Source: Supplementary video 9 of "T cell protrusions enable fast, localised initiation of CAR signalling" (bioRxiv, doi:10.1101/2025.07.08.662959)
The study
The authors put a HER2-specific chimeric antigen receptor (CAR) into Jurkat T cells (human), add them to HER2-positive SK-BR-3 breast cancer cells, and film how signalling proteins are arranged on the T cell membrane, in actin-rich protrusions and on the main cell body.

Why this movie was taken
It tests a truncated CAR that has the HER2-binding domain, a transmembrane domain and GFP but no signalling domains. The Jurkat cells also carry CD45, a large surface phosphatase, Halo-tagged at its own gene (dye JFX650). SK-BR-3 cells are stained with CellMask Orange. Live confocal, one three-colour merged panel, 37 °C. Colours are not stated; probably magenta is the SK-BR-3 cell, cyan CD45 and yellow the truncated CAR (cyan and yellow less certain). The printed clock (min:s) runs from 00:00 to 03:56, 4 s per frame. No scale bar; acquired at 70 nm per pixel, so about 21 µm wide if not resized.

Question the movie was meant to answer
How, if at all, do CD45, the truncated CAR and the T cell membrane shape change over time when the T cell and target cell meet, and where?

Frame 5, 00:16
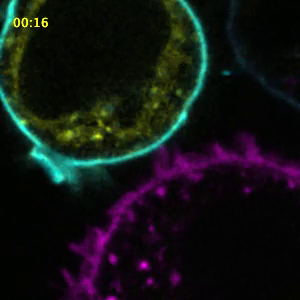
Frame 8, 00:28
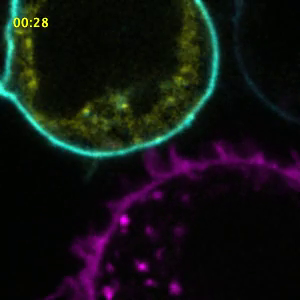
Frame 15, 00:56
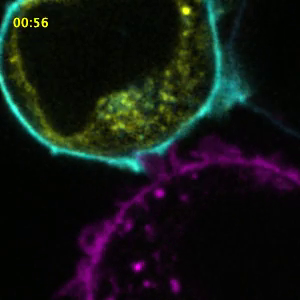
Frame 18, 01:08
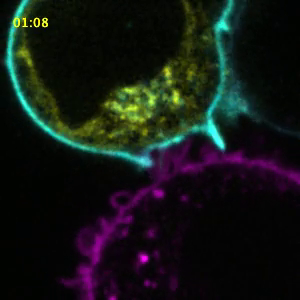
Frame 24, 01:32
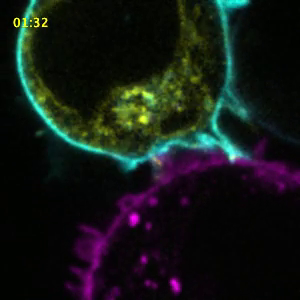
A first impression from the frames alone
Thin free fingers look richer in CAR relative to CD45 than the broad sheets, before any binding. Seen: several faint, slender protrusions (00:04, 00:24, 00:28, 01:32, and the tip of a forked veil at 01:44) have a greener mix of the two markers. The broad sheets at 00:04, 00:52 and 02:28 and the thick spike at 01:08 look almost purely CD45. Similar greenish tips appear on the folded free-side sheet at about 02:28-02:40. Established: CD45 is reported to be scarce at microvillus tips of resting T cells. Inference: the Jurkat cell may have at least two kinds of protrusion, CAR-permissive low-CD45 fingers and CD45-rich lamellae. If so, part of the CAR/CD45 segregation exists before HER2 binding and independently of signalling, and the kind of protrusion that lands would influence whether a CAR cluster forms. This qualifies the notes' statement that free protrusions show no visible CAR enrichment. The signals are very dim, so sequential channel capture or display scaling could mimic the effect.

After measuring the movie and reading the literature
Some free T-cell fingers look CAR-rich, not all
A few faint, unattached fingers on one T cell show more CAR relative to CD45, but about half of the equally thin fingers do not and several sheets do, so the movie does not show a separate CAR-rich, CD45-poor class of finger, and the cause of the colour in the few is untested.

The test this claim needs, raw CAR and CD45 channels against a membrane dye, could not be run from this merged video. What follows concerns one cell.

A T cell touches its target first with thin protrusions. If some already carried CAR but little CD45, part of the separation needed for signalling would precede binding.

The green tint is seen. In 4 of 6 named fingers the CAR-ward index is 0.26-0.77, against 0.02-0.19 on thick spikes, and the CAR signal has the finger's own shape. The two colours do not slip apart when the cell edge moves, so a long delay between channels is unlikely.

The rule drawn from it fails. Eight of 15 thin free structures read 0.09 or less. Sheets mostly span 0.02-0.22, and two dim ones read 0.27 and 0.49. Fingers and sheets do not differ on the index (medians 0.09 and 0.155, p=0.47); the other ratio leans the reader's way (0.26 v 0.20, p=0.12). A modest difference could be missed.

Other movies cut both ways. With the full CAR and CD45, one finger site is strikingly CAR-rich (1.75 v 0.43-0.94 on other spikes). With Lck as partner, 5 of 8 finger measurements are clearly CAR-shifted (y/c 1.70-3.14, against 1.13-1.42 on spikes and membrane), one is marginal at 1.37 and two are CD45-movie-like low values, 0.76 and 0.58. Three of the high ones appear to be the same finger. This supports a CAR-rich look in some thin fingers but not CD45 loss, since CD45 was not imaged there. In the CAAX movie out-of-plane haze is also tinted, though that dye is a poor match.

Cause is untested. Identical membranes seen through blue and far-red focus should differ by about 1.3-fold between thin fingers and upright membrane, and compression adds scatter up to 0.41 from a true 0.19. Together these cover the milder fingers, but not readily the 00:24 finger or the strongest ones in videos 7 and 8. Local CAR enrichment in a few fingers therefore remains possible.

The paper found, in 34 and 37 cells with a membrane reference, neither CD45 depletion nor CAR enrichment in free protrusions on average. Its Figure 6 profiles only this movie's thick spike. CD45 loss from microvillus tips before contact is already published at a finer scale.

Verdict: real colour differences in a few fingers, no demonstrated two-class system, cause open, low interest until raw channels are measured.

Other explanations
1. Real CAR enrichment in some fingers without CD45 loss (about 35% for at least some fingers). For: f7; video 8 f10-11; video 7 fingers rich in CAR against Lck; CAR pre-clusters in resting cells (Supplementary Fig. 3A). Against: 8 of 15 thin structures here show none; population CAR enrichment in protrusions is nil (37 cells, p=0.61).

2. As proposed: CD45-poor, CAR-permissive fingers distinct from CD45-rich lamellae (about 8%). For: CD45 pre-exclusion at microvillus tips is published (PMC8222282); y/c medians lean this way; in video 7 sheets (0.54, 0.64) are less CAR-tinted than most fingers, and in video 8 sheets (0.27, 0.31, measured after contact) are less tinted than its nine spike or finger measurements (0.43-1.75). Against: f5, f6, f26, f28, f29 are thin and CD45-dominated; tip thirds are not consistently greener (f1 0.33 v 0.26; f7 0.71 v 0.77; f3 upper 0.12 v 0.19); video 7 shows the tint with Lck, so CD45 loss is not needed there.

3. Delay between colour channels: largely excluded. Edge offset did not depend on speed (365 and 274 edge points; 95% interval of slope -0.018 to 0 and 0 to 0). A rank correlation for peak offsets was weakly significant (p=0.016 and 0.030, slopes 0). Isolated fast fingers could behave differently.

4. Compression alone: enough for f1, f2, f8, f24, not f7; original encoder settings unknown.

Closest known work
PMC8222282 (opened): CD45 mostly pre-excluded from microvillus tips before antigen encounter. Same idea; differs in expansion microscopy at 30-40 nm, primary lymphocytes, tips rather than whole fingers, no CAR.
PMC13187322 (opened): published version of this study; neither CAR enrichment nor CD45 depletion in free protrusions on average.
PMC5821895 and PMC10036606 (abstracts only): CD45 separation in engaged microvilli, after contact.
PMC10546894 (abstract only): review of pre-formed organisation on microvilli.
Left as new: only the possible finger-to-finger variation in CAR load before contact, whose cause is untested.

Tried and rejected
Automatic protrusion segmentation mixed halo, body edge and a neighbouring cell; not used. Channel delay tested and largely rejected. Compression simulated; insufficient for f7. Optics simulated with assumed focus sizes; explains about 1.3-fold, up to 1.43-fold with an assumed colour shift, not two-fold or more. One sheet box (f4) fell on background and was dropped. Boxes and lines in videos 3 and 7 were hand-placed, without intervals. Video 3 is a weak control: its CAAX dye is JF571, not far-red, and shares a spectral range with CellMask Orange. My first draft called the tint an artefact; that cause is not demonstrated, so the claim is narrowed to the absence of a finger/sheet rule.

